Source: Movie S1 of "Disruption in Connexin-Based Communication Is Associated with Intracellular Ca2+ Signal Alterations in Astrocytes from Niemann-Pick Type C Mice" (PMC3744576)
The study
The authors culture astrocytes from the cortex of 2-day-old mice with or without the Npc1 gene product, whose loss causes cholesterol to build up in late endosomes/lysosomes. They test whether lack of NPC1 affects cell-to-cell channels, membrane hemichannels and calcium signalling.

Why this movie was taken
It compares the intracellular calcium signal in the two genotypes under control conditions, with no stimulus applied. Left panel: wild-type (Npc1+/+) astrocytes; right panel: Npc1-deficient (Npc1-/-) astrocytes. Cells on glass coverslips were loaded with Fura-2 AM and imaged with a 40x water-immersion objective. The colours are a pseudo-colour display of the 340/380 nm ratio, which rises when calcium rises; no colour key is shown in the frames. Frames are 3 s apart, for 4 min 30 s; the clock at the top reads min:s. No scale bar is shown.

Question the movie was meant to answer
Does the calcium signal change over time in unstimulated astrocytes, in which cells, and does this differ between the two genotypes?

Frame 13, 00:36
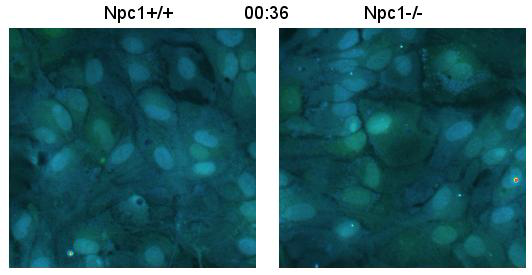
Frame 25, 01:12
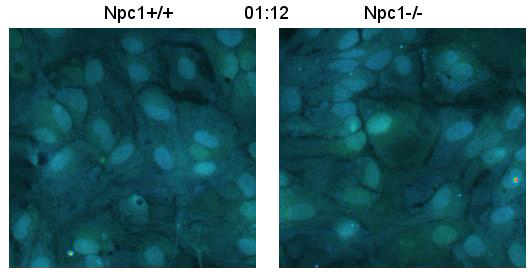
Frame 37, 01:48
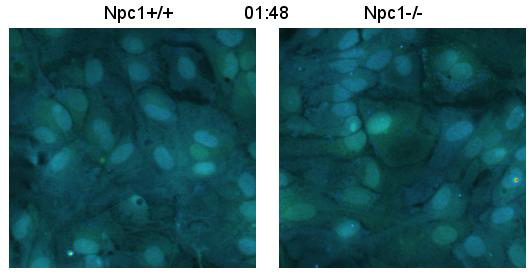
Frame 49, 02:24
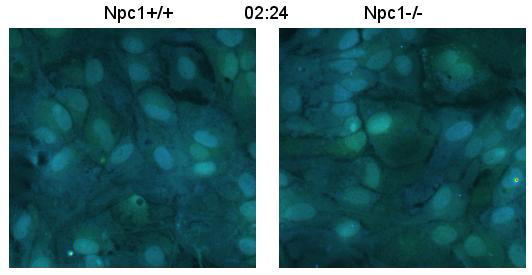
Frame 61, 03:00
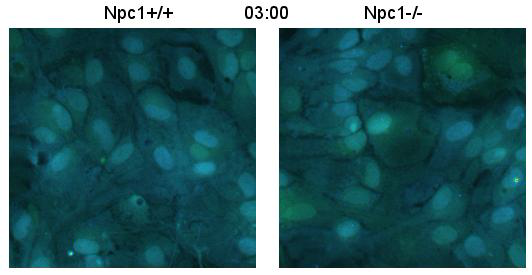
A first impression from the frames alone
One unstimulated Npc1-/- astrocyte pulses about every 40 s while its peaks shrink, its troughs rise and its pulses broaden. The frames show a weak rise near 00:20, then pulses near 00:51, 01:33, 02:10, 02:45-03:00 and 03:30. The interval stays near 40 s. The pulses become lower and slower, and the cell settles at a slightly raised level after about 03:40. A steady period with a closing swing resembles a damped oscillator approaching a steady state. It does not look like random store release, where intervals would scatter. Inference: the ER refills less completely, IP3 falls, or clearance slows. An untested possibility is that sterol overload alters refilling.

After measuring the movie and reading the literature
Calcium pulses fade in resting astrocytes
One unstimulated NPC1-deficient astrocyte gives evenly spaced calcium pulses that shrink from the second pulse on, but most repeatedly pulsing regions in the same field, and the two such regions in the normal field, also end with lower peaks, so this looks like ordinary run-down of a calcium rhythm.

What weakens the pulses cannot be tested here: there are no raw channels, no drugs in this movie and no second movie. What can be tested is the shape of the trace and whether the cell is alone.

The pulses are real in this one cell. A large Npc1-/- cell with two touching nuclei brightens at 18, 51, 93, 129, 168, 210 and faintly 252 s, in nuclei and cytoplasm together. After a first gap of 33 s, intervals are 36-42 s. From the second pulse the amplitude falls from 0.27 to 0.04 of the hue-derived ratio. The first pulse is small, so this is not a decay from the start.

Two parts of the first reading do not hold. The trough rises by about 0.04 beyond silent-cell drift, but this cell also dims more than its silent neighbours, and dye loss could cause a rise of that size. Broadening is not a trend: the 168-s pulse is broad and the next is narrow. Dye loss cannot explain the amplitude fall, because it would keep at least 84% of the swing.

The cell is not alone. All 6 other mutant-panel block groups with three or more peaks end with a lower peak than they began, 3 of them strictly in order; so do both wild-type groups with three peaks. Against this, one mutant cell, the authors' cell 1, grows, and other cells start late. So the fading is neither private to the granule-bearing cell nor shown to depend on NPC1. This cell stands out only in fading faster, keeping a flat mean and having more pulses.

The simplest account is run-down of store release, through weaker drive, desensitisation or poor refilling. The paper links the excess of oscillating mutant cells to Cx43 hemichannels and P2Y1, and finds it unchanged in calcium-free medium. Its Fig S1D, from the same field, shows this cell only moderately green at the ATP snapshot, below its own earlier peak. This fits run-down but is one frame judged by eye.

The paper shows the cell in Figs 4A and S1D but does not plot it or describe fading; plotted cells 4 and 5 end lower without comment. The figure and movie clocks differ about 1.3-fold, so the period is 40 or about 51 s.

Gradual loss of amplitude is known in agonist-driven cells (PMC4705955), and regular spontaneous trains are known in cultured astrocytes (PMC2917103). What remains is a small new example of a known kind. Raw traces over 20 minutes, with and without MRS2179, would be the next step.

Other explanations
1. Damped oscillator nearing a steady state, the first reader's reading: about 20%. For: even period, near-exponential envelope, flat mean, slower rises; its minimum rises more (0.211 to 0.246) than in the other pulsing ROIs (-0.003 to +0.010). Against: six intervals in 1 cell, small first pulse, insecure trough. Test needed: raw 340/380 over 10-20 min; cannot be run.
2. Dye loss or background compressing the ratio: <5% for amplitude, about 40% for the trough rise. For: dimming of 22-36%. Against: arithmetic keeps at least 84% of swing; cell 1 grows while dimming.
3. Random store release that happens to fall in order: about 10%. For: post hoc choice, short record. Against: CV 7%.
4. Handling or UV light evokes pulses that then fade: about 20%, overlaps the best explanation. For: most groups in both genotypes end lower. Against: late starters, cell 1. Not testable; S1D shows ATP only after 5 min, so added ATP is not the trigger.
5. Sterol overload altering refilling: about 5%. Against: fading also in 2 of 2 wild-type groups and in cells without conspicuous granules. No sterol stain of this cell.
6. Movement or repeated frames: <3%; no repeats, parts of the cell agree.

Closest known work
Nearest: PMC4705955 (opened in passages): agonist-driven Ca2+ oscillations in RBL cells lose amplitude gradually 'because of receptor desensitization', faster after STIM1/Orai1 knockdown or Li+. Same: run-down over minutes. Differs: mast-cell line, added LTC4. Left as new: only an unstimulated primary astrocyte example with regular timing.
PMC2917103 (opened in passages): unstimulated cultured astrocytes; trains regular to irregular; regular spikes when base calcium is high, before return to rest. Differs: no decaying envelope in the passages read.
PMC12341962 (opened in passages): thin spikes change to broad oscillations in one trace in STIM1/2-null HEK cells, modelled through IP3 feedback. Differs: cell line; broadening is not a trend here.
PMC6891088 (opened in passages): NPC1 loss lowers ER Ca2+ and raises store entry; mechanism background only.
PMC3744576 (source, opened): same field, oscillating fraction and drug effects; not the fading.
PMC5660282 (title and opening only): diverse ATP-evoked astrocyte responses.

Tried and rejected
Repeated frames: none. Silent drift as full cause of the trough rise: leaves about 0.04, but cell-specific dye loss remains possible. Bleach compression of amplitude: rejected by arithmetic. Monotone broadening: rejected. Fading private to this cell: rejected. Fading specific to Npc1-/-: not supported, 2 of 2 wild-type groups with three peaks also end lower. An earlier block comparison (217 of 264 mutant, 44 of 89 wild-type blocks swinging less in the second half) pointed to a genotype difference, but its blocks are not independent and wild-type blocks sit near threshold. Timing shared with neighbours: not found. Ten literature searches found no decaying spontaneous train in NPC1 astrocytes among open papers.

